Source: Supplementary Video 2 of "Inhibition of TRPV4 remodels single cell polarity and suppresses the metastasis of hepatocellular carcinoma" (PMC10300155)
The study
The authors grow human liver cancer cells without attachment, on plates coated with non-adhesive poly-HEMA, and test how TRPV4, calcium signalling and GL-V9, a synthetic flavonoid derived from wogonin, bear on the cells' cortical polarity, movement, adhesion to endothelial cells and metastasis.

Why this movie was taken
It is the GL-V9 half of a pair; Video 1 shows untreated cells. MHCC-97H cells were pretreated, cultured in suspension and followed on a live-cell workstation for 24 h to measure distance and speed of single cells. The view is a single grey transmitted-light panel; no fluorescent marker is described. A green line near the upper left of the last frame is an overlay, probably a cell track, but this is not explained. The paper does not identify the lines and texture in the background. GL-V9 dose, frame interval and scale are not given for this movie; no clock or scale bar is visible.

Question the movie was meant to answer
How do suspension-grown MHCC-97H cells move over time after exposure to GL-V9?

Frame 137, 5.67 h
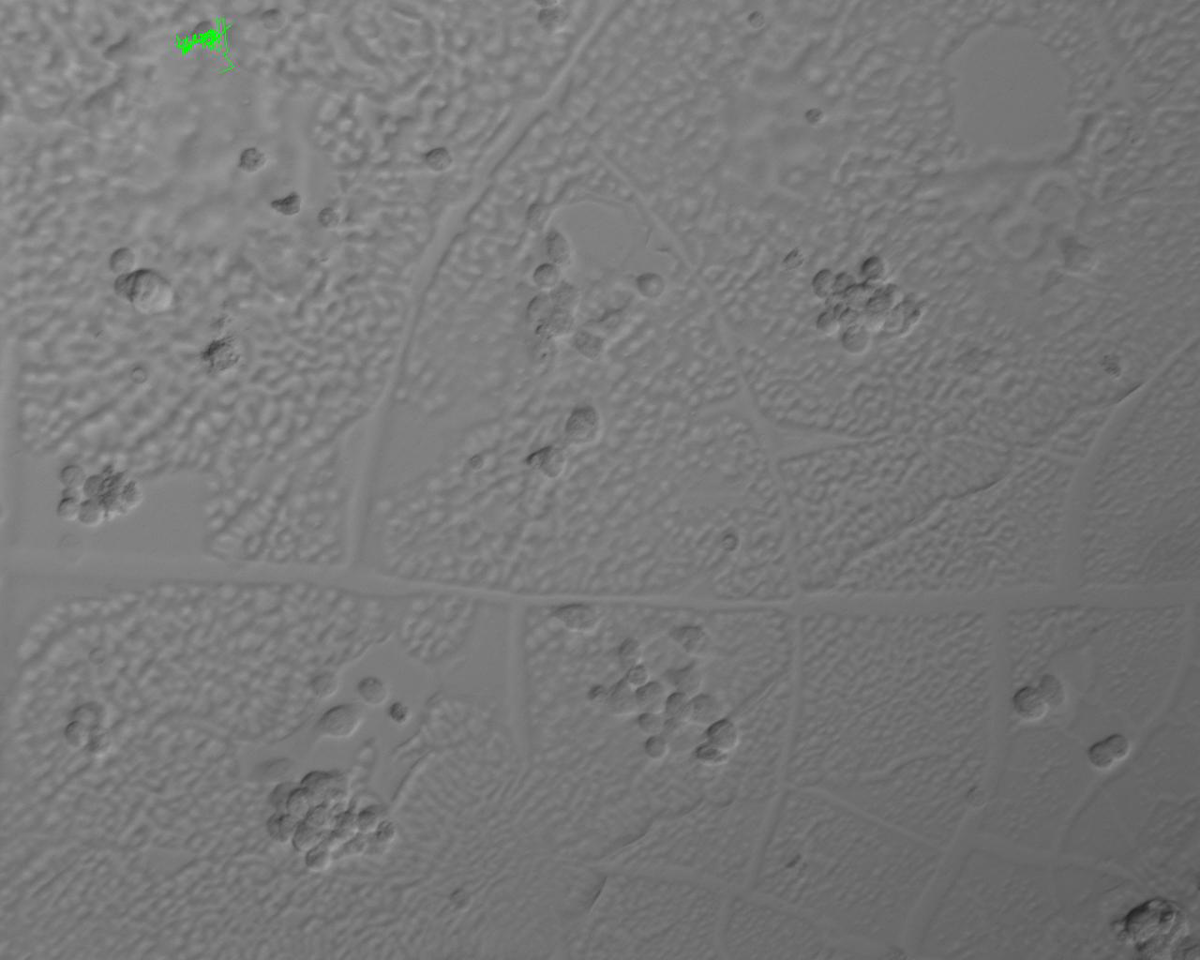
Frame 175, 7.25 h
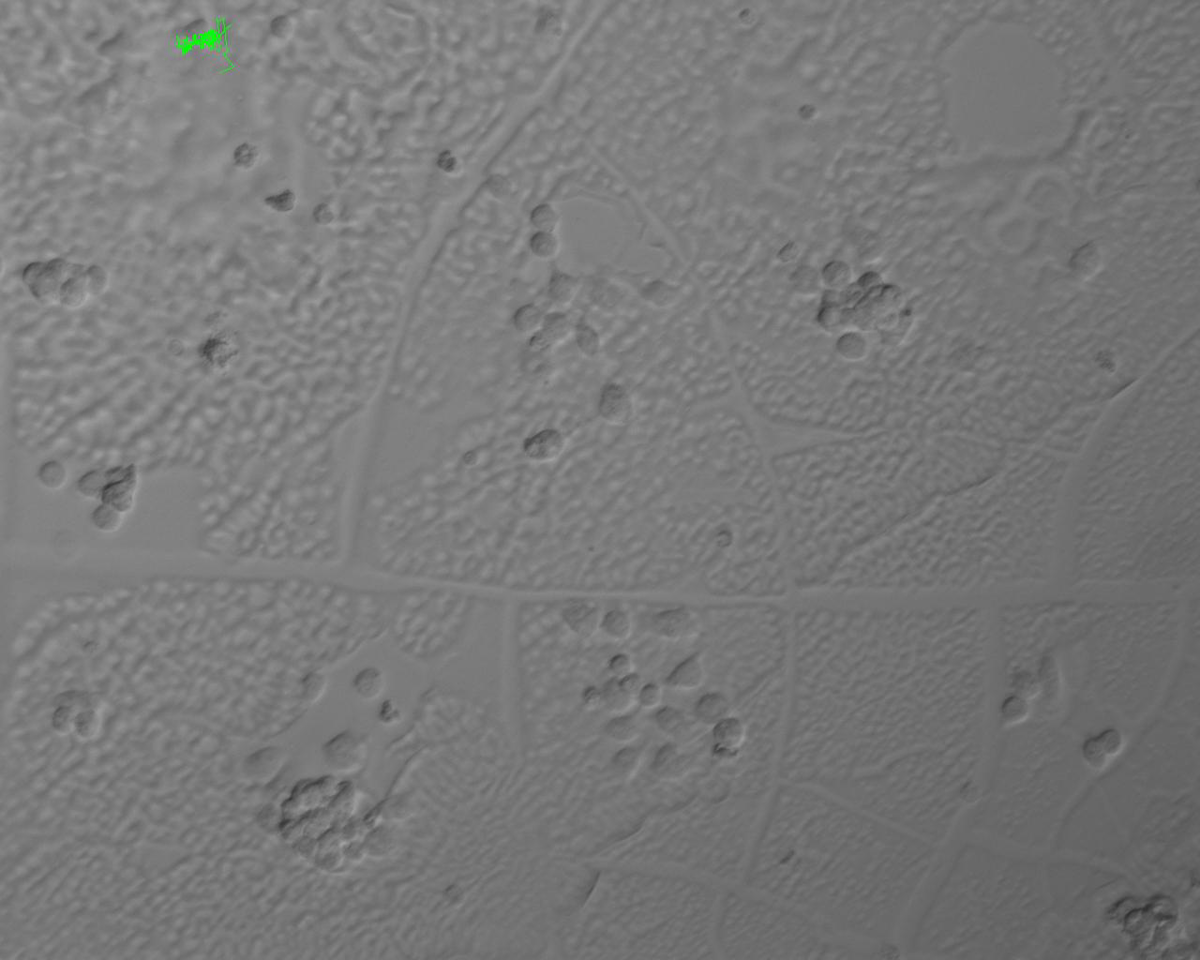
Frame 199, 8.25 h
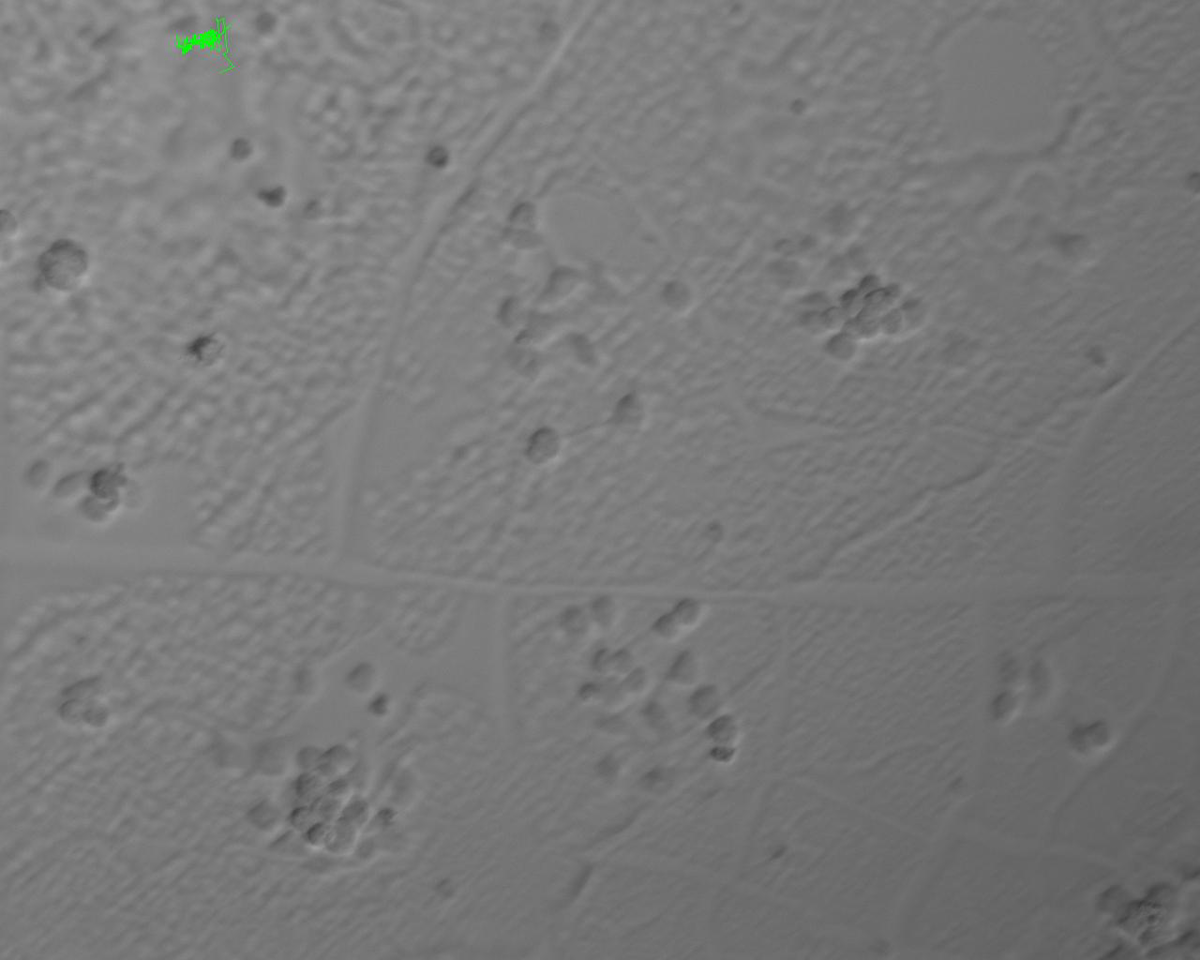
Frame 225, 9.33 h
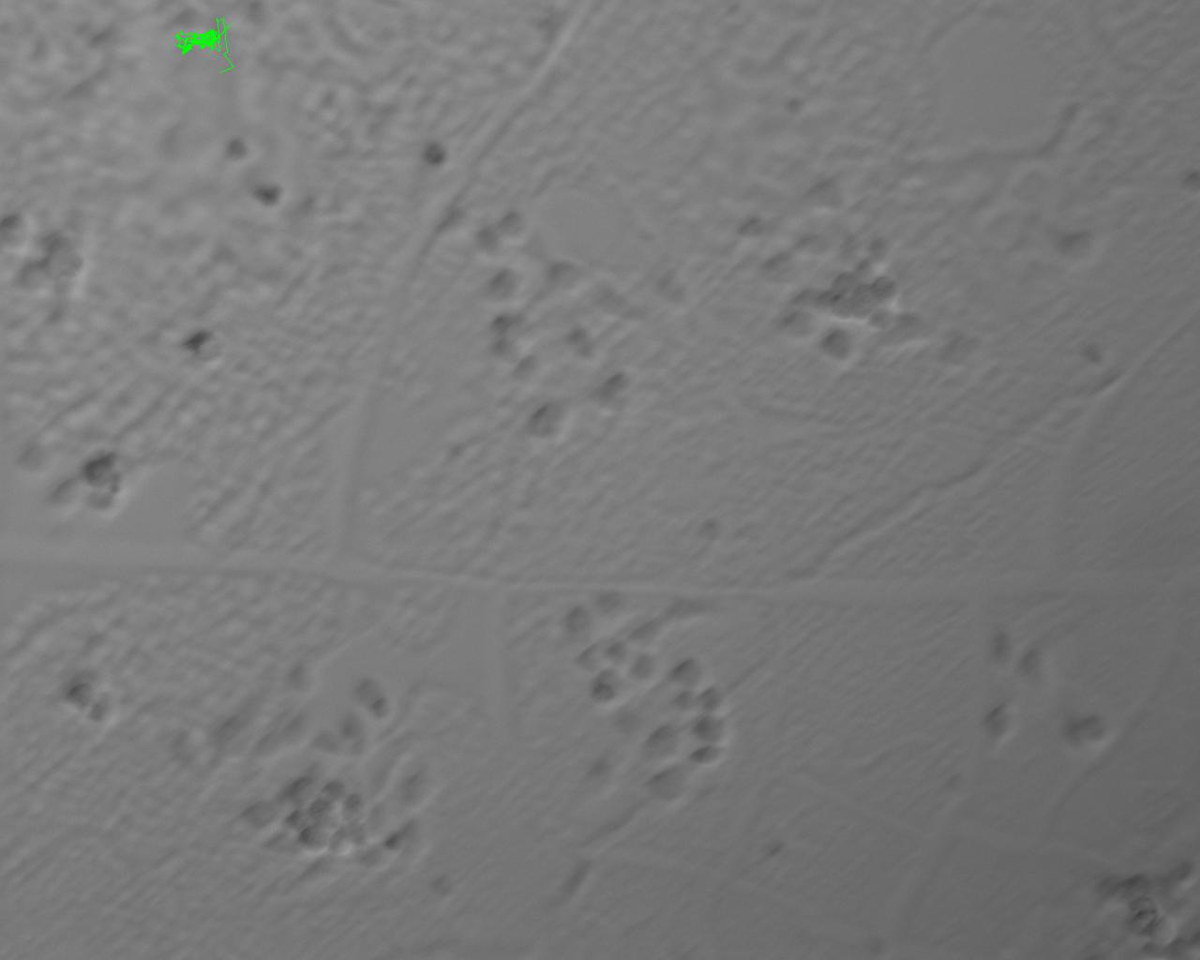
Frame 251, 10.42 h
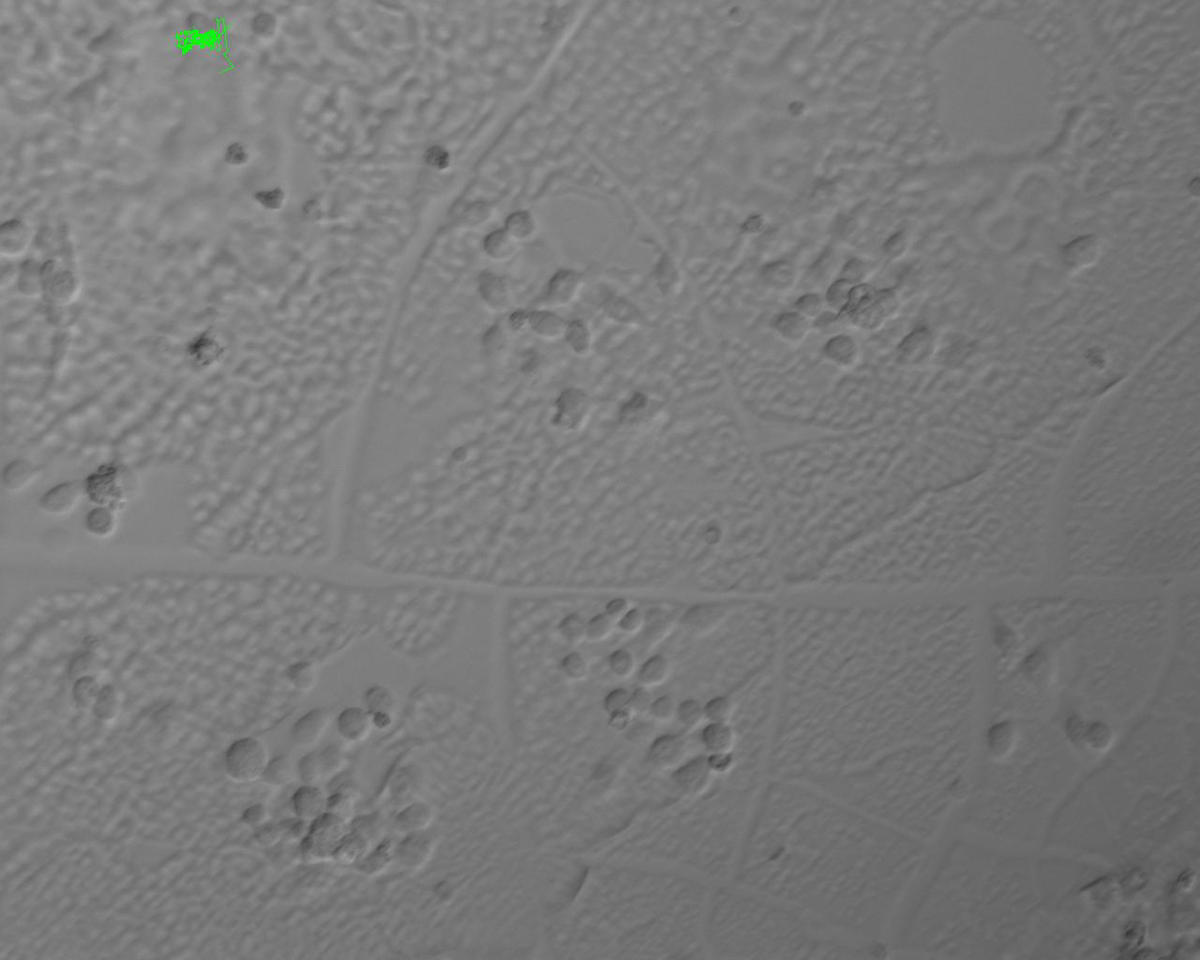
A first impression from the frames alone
Expanding cell groups stop at seams in the coating and take on the shape of the panel they occupy. Seen: the lower central group opens from about 4 h. It later fills a nearly rectangular area, with cells in a row just under the horizontal seam (clear at 23.29 and 24.00 h) and none clearly beyond the vertical seam to its right. The right-hand group lines up along one straight edge from about 11 h. The upper and lower groups stay on their own sides of the horizontal seam, although early singles lay on or rolled along it. Inference: ridges or cracks in the film act as fences or guides, so displacement after the first hours partly measures panel size. Contact guidance and trapping by surface relief are known in other cells. The notes treat seams as scenery.

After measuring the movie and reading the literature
Seams in non-stick coating pen in cancer cells
In two movies, one treated with the drug and one not, liver cancer cells on a dish meant to keep them unattached come to avoid the seams in its surface, and in the untreated one they cross the seams about five times less often than chance predicts.

Three things were not tested: the physical nature of the seams, a seam-free surface, and the effect on the paper's pooled speeds. There is one movie per condition.

The cells are meant to be in suspension, over a surface they cannot hold. In both movies that surface is divided by seams, and cells come to avoid them.

The untreated movie is the better test, since its cells can be detected automatically. At frame 1 they lie on seams as often as chance predicts (11% within 8 px; shifted seams 10%). By frames 201-261 it is 2%, with a pile-up 15-20 px away. Over 19 seams, linked tracks cross 37 times in frames 121-277, where shifted seams predict about 204; nine seams are never crossed, including the two broadest-looking. Cells 14-20 px from a seam step half as far across it as along it, and 6 of 868 three-hour windows change panel (0.7%, null 4%).

Some results go against a strict fence. Two seams (O, Lx) are crossed as often as chance. Earlier on (frames 31-151) crossings fall only to 59 against 127. Cells on a seam show no guidance. An arch-shaped panel empty to frame 121 holds two cells by 281.

The GL-V9 movie agrees by an indirect measure. Film texture defeats detection, so I mapped where the image changes. Activity covers 20% of the field but 4% of seam centrelines, below every shifted control. Only about five of 13 seams are informative one by one, and the horizontal seam is not clearly quiet. The first reader is right about the central group's top and right edges; its left and lower edges lie on no seam. A cell sits on a thin seam at frame 420, and a loose cell leaves the panel on the right before frame 20, perhaps across a seam.

So a partial barrier is seen; its cause is not. Relief and lower adhesiveness remain about equal. Late in the untreated movie many cells are flattened with processes, so at least some are attached and crawling. The tracked control cell runs along a seam and stays in one panel; that is one cell.

Fig. 5G plots tracks without the substrate; the passages and Methods read do not mention seams. The movies also differ in film texture, clumping and frame number (289, 577). I have not shown that any of this alters the reported drug effect.

The nearest paper opened finds that almost none of 25 non-macrophage cell types cross non-adhesive gaps. What is left as new is the accidental case, in a suspension assay.

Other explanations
1. Chance placement or clumps expanding where they settled: against, occupancy falls from chance and shifted-seam nulls fail in both movies; for, several group edges in the main movie lie on no seam. 8%.
2. Detection gap over bright seams: against, frame 1 finds chance numbers on seams with the same detector; for, focus and cell shape change later, so a small bias is possible. 4%.
3. Crowding and cell-cell contact alone: against, near-empty panels persist beside occupied ones; not modelled. 3%.
4. Non-adhesive lines rather than relief: a rival for mechanism only, not excluded. 45%.
5. Settling off raised ridges: the outward drift of 0.5-1 px/h fits; it does not by itself explain steps along edges. Contributes, not separable here.
6. GL-V9 effect: against, seen in untreated cells. 2%.

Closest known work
Nearest: PMC10427406 (opened, passages). Macrophages cross 40 um non-adhesive PEG gaps, but almost none of 25 other cell types, cancer cells included, do. Same: cells kept to islands by strips. Left as new: an accidental seam pattern, in an assay described as suspension culture, in MHCC-97H cells.
PMC7145876 (opened, passages): normal and breast cancer cells migrate along PDMS microgroove walls. Same: edge guidance; differs: engineered grooves.
Not opened, abstract openings only: PMC8759655 and PMC11062138, PMC2843632, PMC4030890, PMC13346887. Ten searches found no report of coating seams penning cells in a poly-HEMA or anti-adherent motility assay; a limited search.

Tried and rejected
Dark-blob detection in the main movie gave about 330 hits, mostly film texture; replaced by a temporal activity map. Background-subtracted detection in defocused main frames was usable only by eye. Ridge-versus-groove by focus was inconclusive. The share of the green control track near seams (0.47 within 28 px, area 0.32) is one track and not used as a test. Nulls are shifted seams on real tracks, not simulated walks. Seams were traced by hand; linking allows 14 px per two frames, so faster crossings are missed. The width-dependence claim of my first version is withdrawn to a suggestion.

